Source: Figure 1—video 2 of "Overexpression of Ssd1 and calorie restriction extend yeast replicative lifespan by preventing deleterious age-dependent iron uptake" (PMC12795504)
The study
The authors hold single budding yeast (Saccharomyces cerevisiae) mother cells in microfluidic traps and image them throughout their replicative lifespan, the number of divisions before death. They ask how the mRNA-binding protein Ssd1 and calorie restriction affect ageing.

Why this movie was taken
It follows a cell of the SSD1-GFP control strain, in which eGFP-tagged Ssd1 is expressed from its own promoter, for comparison with a strain overexpressing it from the GPD1 promoter. Green is Ssd1-GFP fluorescence. The supplied caption says bright field, but the frames are green fluorescence; the captions of the paired bright-field and fluorescence videos seem to be mixed up, so the strain is not fully certain. One panel. The methods give an image every 20 min for up to 96 h, 60x objective, z-stacks of 5 steps over 8.5 µm. Many frames are repeats (about 113 distinct). No clock or scale bar is known.

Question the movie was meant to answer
How bright is Ssd1-GFP in the cell, how is it distributed, and does either change as the cell ages?

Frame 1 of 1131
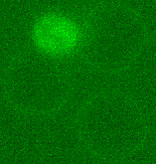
A single budding yeast mother cell rests against two posts at the mouth of the microfluidic trap, carrying eGFP-tagged Ssd1, so local brightness reports how much Ssd1 lies there. In other work, Ssd1 is a mainly cytoplasmic protein that binds the 5' untranslated regions of selected mRNAs, many encoding cell-wall proteins, and represses their translation (PMC8934651). The kinase Cbk1 phosphorylates it and relieves that repression, supporting wall building during bud growth; under stress, Ssd1 can gather with mRNAs in P-bodies. A mother divides a limited number of times, keeping much of the age-linked damage while her daughters start young. Holding one cell in place lets the authors ask whether Ssd1's amount or distribution changes along the way.

At this starting point the cell is round and holds Ssd1 at a modest level, about twice as bright as its surroundings, which would fit expression from its own promoter, although the strain is uncertain. Ssd1 is spread through the cell without a distinct condensate; the slight mottling is within the noise. No dark vacuole or nucleus is resolved, probably because of blur and weak signal. The paired bright-field view shows no bud either, so she is between buds. Her replicative age is not shown.

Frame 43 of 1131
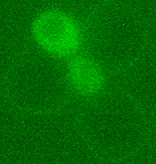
The mother has started a cell cycle and built a bud, filling it with Ssd1 as it grew. A faint outgrowth on her flank became a small bud, then swelled into an elongated bud over half her length, still beside her across a narrow neck. If each distinct image is 20 min apart, this took roughly 80 min, a normal pace for a young, dividing cell. Whether cytokinesis has finished cannot be seen.

Ssd1 probably entered with the cytoplasm flowing through the neck. The bud is dimmer than the mother, but a thinner cell holds less protein along the light path, so its concentration need not be lower. Ssd1 shows no clear concentration at the bud tip or neck, where wall synthesis occurs, and no granules. The mother's overall Ssd1 level has not clearly changed, but her interior now looks dimmer than her periphery, probably a vacuole excluding Ssd1.

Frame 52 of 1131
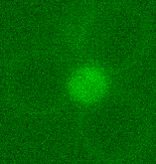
Mother and daughter have completed their division and come apart: the two-cell pair is now a single unbudded cell, and the other cell has left, most likely carried off by the medium flow. If distinct images are 20 min apart, this took about one interval. In budding yeast, chitinase and glucanases made by the daughter digest the septum to free the two cells; Cbk1 helps switch on those genes.

The cell that stayed is very probably the daughter. She lies where the bud had grown in between the posts, has the bud's width and is narrower than the mother, while the mother had rested outside the gap, exposed to the flow. A new daughter starts with a replicative age of zero, so the lifespan followed from here would begin afresh.

Ssd1 remains diffuse, without granules, at about the mother's earlier brightness. The dimmer interior is no longer evident, as expected if this is another cell with its vacuole placed differently, so it says nothing about ageing.

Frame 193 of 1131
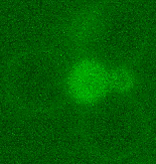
The retained cell is now acting as the mother, cycling repeatedly: she raised a first bud to nearly her own size and lost it, made and lost two more, and is now growing a fourth. If distinct images are 20 min apart, this took roughly 4.7 h, and new buds appeared about every 80 min, so she divides briskly. The buds keep arising on the same side. Haploid yeast typically bud beside the previous division site, guided by landmarks such as Bud3 and Axl2, which could explain this, although the gap between the trap's posts probably also favours that direction.

Ssd1 fills each bud, including the present one, without a distinct granule or a steady concentration at the neck or tip. Her interior dimmed and filled in more than once, which supports a vacuole that excludes Ssd1 and changes shape or position. She is slightly larger, as a growing daughter and then a mother often becomes, but her Ssd1 brightness shows no sustained change. Over these few divisions, there is no visible age-linked shift in Ssd1.

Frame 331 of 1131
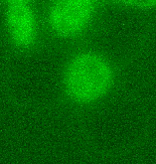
The mother keeps dividing and has enlarged, while her Ssd1 stays diffuse and near its earlier level. She has released four more daughters, all from the same side: the bud she was carrying and the two after it each grew large and left, and a fourth grew over the last hour and has just gone, leaving her unbudded. If distinct images are 20 min apart, this took about 4.6 h, with a new bud roughly every 60-80 min, so her cycle has not slowed.

Dim patches came and went inside her, most clearly just before the last daughter left, again fitting a vacuole that excludes Ssd1. She forms no persistent granule.

The brighter cells newly beside the trap are probably other cells brought by flow. They may contain more Ssd1, but thickness and focus also affect brightness, and their ages are unknown. Their arrival says nothing about the mother's ageing.

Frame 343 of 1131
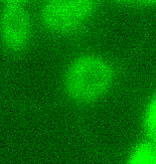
The mother has probably just begun another bud, with her Ssd1 at about its earlier level. Ssd1 shows no clear outgrowth yet, but the paired bright-field view shows a small bright tip at her usual site, where there was none one image earlier. If distinct images are 20 min apart, the unbudded gap was only about one interval, as short as her earlier gaps and no sign of age-related slowing. Ssd1 is again weaker just off her centre and stronger around it, probably because the vacuole has come back into the focal plane or changed shape. One of the neighbours beside the trap now has a similar dim interior, which suggests this is ordinary cell architecture. No granule forms.

Much brighter cells have appeared on her other side. They arrived too quickly to have grown there, so flow or crowding probably moved them in. They may hold more Ssd1, but thickness, overlapping cells or the autofluorescence of dying cells could also brighten them. Their stray light could slightly raise the mother's apparent signal, so small increases in her from here need caution.

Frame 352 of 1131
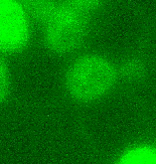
The mother has a new bud: a faint, rounded body about half her width now lies against her flank, dimmer than she is and with a blurred edge, and the paired bright-field view shows it joined to her at the usual site. It has grown fast, from a tip too small to show in Ssd1 to this size in about one interval if that is 20 min; her previous bud made the same jump, so no hidden earlier start is needed. The bud's low brightness reflects thinness and defocus as much as Ssd1 content.

Ssd1 in the mother stays diffuse at about the same level, without granules. Her dim interior has largely filled in, as it has before, probably as the vacuole moved or changed shape.

Her neighbours have been reshuffled again: one very bright cell has gone from beside her and another has appeared on the opposite side, which fits flow or crowding rather than growth.

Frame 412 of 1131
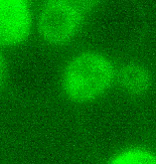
The mother has finished one cell cycle and is well into the next. The faint body on her flank brightened slightly and then left, and a new, barely visible bud appeared on the same side and grew to more than half her width. This repeat makes it likely that the earlier body was a bud rather than a drifting cell. If distinct images are 20 min apart, similar bud stages recur after roughly 100 min, near her earlier pace, so she shows no clear age-related slowing.

Ssd1 fills the new bud as it grows, probably carried in with cytoplasm and ribosomes. In the mother, Ssd1 is now stronger on the side away from the bud and near the bud-facing edge, with a dimmer zone between. These patches are broad, so they look more like cytoplasm around a vacuole than granules; one neighbour shows the same pattern as a clear ring. The mother looks slightly brighter, but sharper focus could explain that, so a rise in Ssd1 is not established.

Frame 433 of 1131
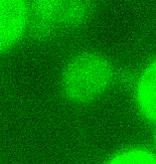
The mother has completed another division and is already starting the next bud. The bud on her flank, about two-thirds her width, disappeared within a single interval, so it most likely separated and was carried away by flow; septum cutting itself is not resolved. She then looked unbudded, and now a faint, small body lies on that same side, which the paired bright-field view shows to be a bud in the gap rather than stray light from the very bright cell that has just arrived beside it. If distinct images are 20 min apart, this all took about 40 min, which fits the short unbudded phase of a cell that is still cycling briskly.

Ssd1 in the mother has become more even: the dim zone and broad patches faded, as expected if her vacuole moved or changed shape, and no granules formed. Her slight brightening has persisted: above background she is now about a fifth brighter than around frame 352. The bright cell arrived only in this last image, so its stray light did not start the rise. More Ssd1 is possible, but focus or cell thickness could also contribute.

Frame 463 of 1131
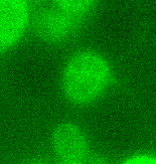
The mother has made and probably released another daughter, and may already be starting the next. The faint body on her flank grew over successive images and became broadly continuous with her through a narrower junction, even as the very bright neighbour moved away, so it was a real bud and not stray light. It has now gone, most likely separated and carried off by flow, possibly helped by the same reshuffling that removed that neighbour. If distinct images are 20 min apart, this took about an hour, and roughly 80 min separates this loss from the last, so she still shows no slowing. A small point on her flank at the same site may be a new bud, as expected for axial budding, though an out-of-focus cell is possible.

Ssd1 filled the bud without visible granules or a clear neck or tip concentration. In the mother it is diffuse. She has stayed brighter through this whole interval than around frame 352, and a little more so in this latest image. With the bright neighbour gone, its stray light cannot explain this; focus or greater thickness could, so an age-linked rise is possible but not established.

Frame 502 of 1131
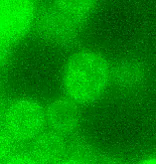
The mother is well into another cell cycle: the point on her flank was a bud. It lengthened steadily at the same site to more than half her width, giving the repeated same-side budding expected if landmarks or the trap direct it. If distinct images are 20 min apart, this took about 60 to 80 min, again near her earlier pace, so she shows no slowing. The bud is still beside her, but its blurred junction does not show whether cytokinesis has begun.

Ssd1 is faintly visible throughout the bud, whose dimness partly reflects thinness and defocus. In the mother, Ssd1 has become stronger on the side away from the bud and weaker near her centre, as in an earlier cycle; cytoplasm around a shifting vacuole probably explains this better than granules. Her overall level is not clearly changed.

A cluster of neighbours arrived within about one interval, and one now touches her. That speed fits flow or crowding, not a second bud, and their stray light makes small brightness changes in her unreliable.

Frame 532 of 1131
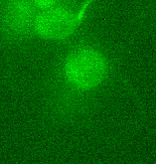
The mother has lost her bud and is well into another cycle, this time budding on a different side. The bud and most of the surrounding cluster disappeared within about one interval, most likely swept off by flow. That bud was well grown, so it had probably separated, although the division itself is not resolved. Over roughly the next hour, if distinct images are 20 min apart, a faint, blurred extension emerged beneath her and enlarged. The paired bright-field view shows it as a rounded bud growing out between two posts, below the focal plane, so its Ssd1 looks weak. The flow may have turned her, or she chose a new site. She kept her place, size and brightness through the flush, so a replacement cell is unlikely.

Ssd1 remains diffuse, without granules, and her dim central zone has largely filled in, again fitting a shifting vacuole. Her signal held near its earlier level after the bright neighbours left, so their stray light had contributed little. Her slightly smaller outline now may reflect tilt or focus rather than shrinkage.

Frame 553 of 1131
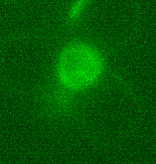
The mother has released the bud beneath her and raised another at the same place. The bud was gone in one image, in Ssd1 and in the paired bright-field view alike, and in the next a new one stood against her edge. If distinct images are 20 min apart, that is fast, but her earlier buds also reached about this size within one interval of first showing. The new bud appeared about 80 min after the previous one, near her usual pace. That the old bud tilted out of view and back is possible but less likely.

Her outline is larger again, which supports tilt or focus, rather than shrinkage, as the reason she looked smaller before. Ssd1 is again weaker in part of her interior and stronger around it, including a broad patch toward the bud, as expected for cytoplasm around a shifting vacuole. No granule is distinct.

The neighbours left in two steps, probably carried off by flow. Her Ssd1 stayed near its earlier level without them, so their stray light was not sustaining her signal, and this interval shows no age-linked change.

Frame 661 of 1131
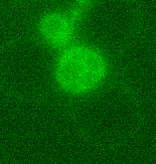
The mother has released two more daughters and is well into another cycle, now budding on the side opposite the bud seen beneath her. That bud left first. She then grew a rounded bud to about three-quarters of her width, lost it, most likely to flow after separation, and raised another at the same place, now over half her width. If distinct images are 20 min apart, these two buds emerged about 100 min apart, at most slightly longer than before, so slowing is not established. The switch in side could mean she turned in the trap or chose a new site. Repeated budding there fits axial landmarks or trap guidance.

These buds lie closer to focus, and their Ssd1 is nearly as bright as hers, supporting the idea that earlier buds looked dim mainly from defocus and thinness. The present bud has a dimmer interior, perhaps an inherited vacuole. The mother is slightly larger, but her Ssd1 remains diffuse, without granules or a sustained change in level.

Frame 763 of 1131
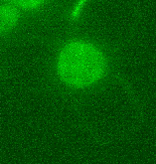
The mother keeps dividing briskly: she has lost the bud she was carrying, made and lost two more, and now appears unbudded. If distinct images are 20 min apart, about 170 min separate the first and last of these losses, or roughly 85 min per cycle, so the slightly longer cycle I allowed for earlier has not become a slowing trend.

The two cycles overlap informatively. Her first new daughter rounded up and moved outward but stayed nearby, and a small bud appeared between them, then a larger one stood in its place. Budding so close to the last division site supports axial budding, though the trap may still steer it. The small body could instead have been the daughter's bud, but a new daughter usually must grow before budding.

Ssd1 fills each bud evenly, without neck or tip enrichment. In the mother it stays diffuse, without persistent granules, and its small brightness changes are within what shifting focus could cause. These added divisions bring no visible age-linked change.

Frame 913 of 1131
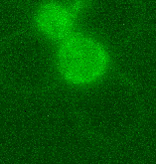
The mother has released two more daughters and now carries another well-grown bud at her usual site. She raised a small bud that grew and then shifted outward; while it was still nearby a new small bud appeared between them, took its place and grew, and she then became unbudded. Another bud has since emerged and grown to about three-quarters of her width. As before, the next bud came up right beside the last division site, which supports axial budding, though the trap may steer it. If distinct images are 20 min apart, these three buds emerged about 80 and then 120 min apart. The second cycle is longer than most of hers, but one such cycle does not establish slowing.

The mother looks slightly larger, as expected with repeated divisions. Ssd1 fills her buds without clear neck or tip enrichment. Dim areas in her come and go, now near her centre with stronger signal along part of her edge, again fitting cytoplasm around a changing vacuole. She shows no persistent granule or sustained change in Ssd1 level.

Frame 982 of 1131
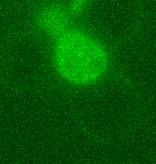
The mother has released one daughter and raised another at the same site. Her well-grown bud rounded up and shifted outward, leaving a gap that supports completed separation, then left with the flow. A small bud followed in about one interval and swelled over three more to more than half her width. If distinct images are 20 min apart, this bud emerged about 120 min after the last, as in the cycle before, against roughly 80-100 min for most of her earlier ones. That may hint at slowing, but it rests on two cycles timed to about one interval.

Just before the bud became visible, Ssd1 was briefly brighter, by about a seventh, in a broad patch beneath a slight corner at the bud site. In other work, Ssd1 moves to the bud and bud neck during mitosis and is thought to associate with new buds (PMC8934651), so this may be a transient enrichment; overlap with an emerging bud or cytoplasm displaced by the vacuole could also explain it. It faded as the bud grew, so it is not a persistent condensate. The mother's overall Ssd1 level shows no sustained change.

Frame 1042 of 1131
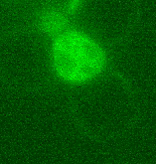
The mother has completed another division and is well into the next, at her usual site, but more slowly. Her bud rounded up and moved outward, leaving a clear gap that supports separation, while a larger neighbour arrived, most likely with the flow. If distinct images are 20 min apart, she then stayed unbudded for about 60-80 min before a small bud emerged on the same flank, roughly 140-160 min after the previous one; it has since grown to about half her width. Her last cycles have thus lengthened in turn, which supports late slowing, though a tiny bud could have been hidden behind the neighbour.

Before and as the bud emerged, Ssd1 was again brighter in a broad patch beneath its site, then evened out as the bud grew. This repeat fits a transient enrichment there, though cytoplasm displaced by the vacuole remains possible. Ssd1 now forms a broad band between two dimmer zones, probably cytoplasm between vacuole lobes rather than a condensate. The mother has become about a fifth brighter over the last four or so images. Her brightness held after the neighbours left, and her width and edge sharpness hardly changed, so more Ssd1 is a real possibility, though rising autofluorescence or a focal shift is not excluded.

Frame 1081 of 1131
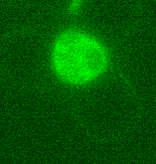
The mother has completed another division and is now in an unbudded phase. Her bud enlarged, then shifted outward until a narrow dim gap lay between them, which supports finished separation, and it left, most likely with the flow. She has shown no clear bud since, in Ssd1 or in the paired bright-field view. If distinct images are 20 min apart, that pause is roughly 30 to 50 min, longer than most of her early gaps but shorter than the one before her last bud. A longer G1 can accompany ageing in other work, but this pause alone is not evidence of slowing.

Ssd1 briefly brightened near the former bud site, then evened out without a visible bud, which weakens my idea that such patches mark bud emergence. It is now weaker in a rounded zone opposite that site, with a brighter rim, probably cytoplasm around a vacuole. No granule is distinct. Her brightening has persisted and, after a slight dip, increased: she is now roughly a quarter brighter above background than around frame 982. Her edge is no sharper and she is only slightly wider, so focus and thickness alone explain it poorly. In other work, Ssd1 protein rises in old cells (PMC6097839), which would fit, but autofluorescence can also increase in a failing cell.

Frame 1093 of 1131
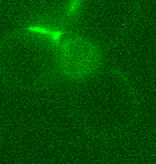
The mother has probably lysed, ending her replicative life. Within one or two distinct images, or about 20 to 40 min if these are 20 min apart, she lost most of her Ssd1 signal and shrank by roughly a fifth in width, leaving a faint ghost. A wall rupture would explain both: turgor collapses, the stretched wall recoils and soluble cytoplasm escapes. Ssd1 degradation or bleaching would not readily explain the shrinkage, and defocus is less likely because the signal above her stays similarly sharp.

A bright streak now extends from her flank, toward the side where she had been budding. It is probably expelled cytoplasm drawn out by flow, although trapped debris is possible and the breach is not resolved. In other work, Ssd1 supports wall integrity, but this movie does not show why the wall failed.

Her preceding unbudded pause may have been a terminal arrest. The sudden dimming is therefore best read as death, not a gradual age-linked fall in Ssd1.

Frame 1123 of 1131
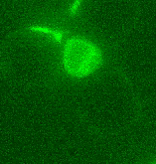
The mother's remains are becoming more fluorescent without regaining volume or budding, which fits a dead cell turning autofluorescent better than one making new Ssd1. If distinct images are 20 min apart, the signal roughly doubled, stepwise, over about an hour, from a faint ghost almost to her brightness before death. Her width stayed reduced and one side flattened, as expected without turgor, and in the paired bright-field view she stays a collapsed, coarsely granular body that does not recover. Autofluorescence of damaged or cross-linked material is my guess; this channel cannot separate it from residual Ssd1-GFP, which could also look brighter as the remains condense or come into focus. Ssd1 resynthesis is very unlikely in such a cell.

The signal is stronger along one side, but no granule is distinct. This late brightening should not be counted as an age-linked rise in Ssd1.

The bright streak has persisted, only slightly thinner, with a gap now separating it from her. Soluble cytoplasm would wash away, so I now favour trapped debris or a flattened dead cell over the expelled contents I suggested.

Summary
Budding yeast divide asymmetrically: a mother builds a bud, fills it with cytoplasm, including Ssd1, and releases it as a daughter. Times assume about 20 min per distinct image. After the first division (about 1.7 h, frame 52) the cell left in the trap was very probably the daughter, so the lifespan followed started near age zero. She then made 22 daughters, by the count printed on the paired bright-field movie, usually on the same side, which fits axial landmarks or trap guidance. At about 17 h, and again at 19 h (frames 532–661), her budding side changed. Her cycles averaged about 80 min for the first 13 daughters and about 107 min for the last nine, with the final bud emerging 140–160 min after the one before. She became roughly 40% wider, starting from a small newborn, and dim interior zones, probably vacuole, came and went. After one last separation and a pause of 30–50 min, she abruptly lost signal and shrank at about 36 h (frame 1093), as a collapsed cell in bright field, so she lysed. Over the next hour her remains brightened (frame 1123), probably from autofluorescence.

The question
The movie answers this partly. Ssd1-GFP was modest, about twice the surrounding brightness at the start, and diffuse in mother and buds, without a persistent granule (frames 1, 343, 502, 913). The companion fluorescence movie of the overexpressing strain does show bright puncta, and the same measure that picks them out finds none here, so condensates that bright would have been seen; smaller ones could be hidden by noise. Local changes mostly fit cytoplasm around a shifting vacuole. Above background, her brightness rose by about a third from the first two hours after frame 52 to the middle of her life, but largely in step with her width, so a thicker cell may explain it. In the last three hours or so (frames 1003–1090) it rose another quarter with little further growth, and stayed up. That fits a late rise in Ssd1, as seen in old cells in other work (PMC6097839), but autofluorescence, focus and unknown display scaling are not excluded. The drop at frame 1093 and the rise by frame 1123 report death and should not count as age-linked changes. One cell of uncertain strain cannot establish how Ssd1 behaves with age generally.

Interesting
1. She slowed only modestly before dying abruptly. In other work, yeast cycles slow as senescence approaches (PMC9444243), so wall failure may have cut her life short soon after slowing began. I am confident of lysis, less of its cause. Propidium iodide and an osmotic stabiliser such as sorbitol would test this.

2. Ssd1 sometimes brightened by about an eighth in a broad patch near the bud site, twice before bud emergence (frames 931–940 and 991–1020). Most other bud emergences late in life lacked it, and similar patches came at other stages. It could mean brief recruitment to the new bud site, or cytoplasm displaced by the vacuole. My confidence is low. Faster confocal imaging with a polarity marker, a vacuole dye and free GFP as a control would separate these.

3. Her Ssd1 signal was highest in the hours just before death, during her longest cycle and last pause. Cause and consequence cannot be told apart here. An untagged mother imaged the same way would show how much is autofluorescence, and a volume-normalised second fluorophore would correct for size; more cells would show whether the rise predicts death.

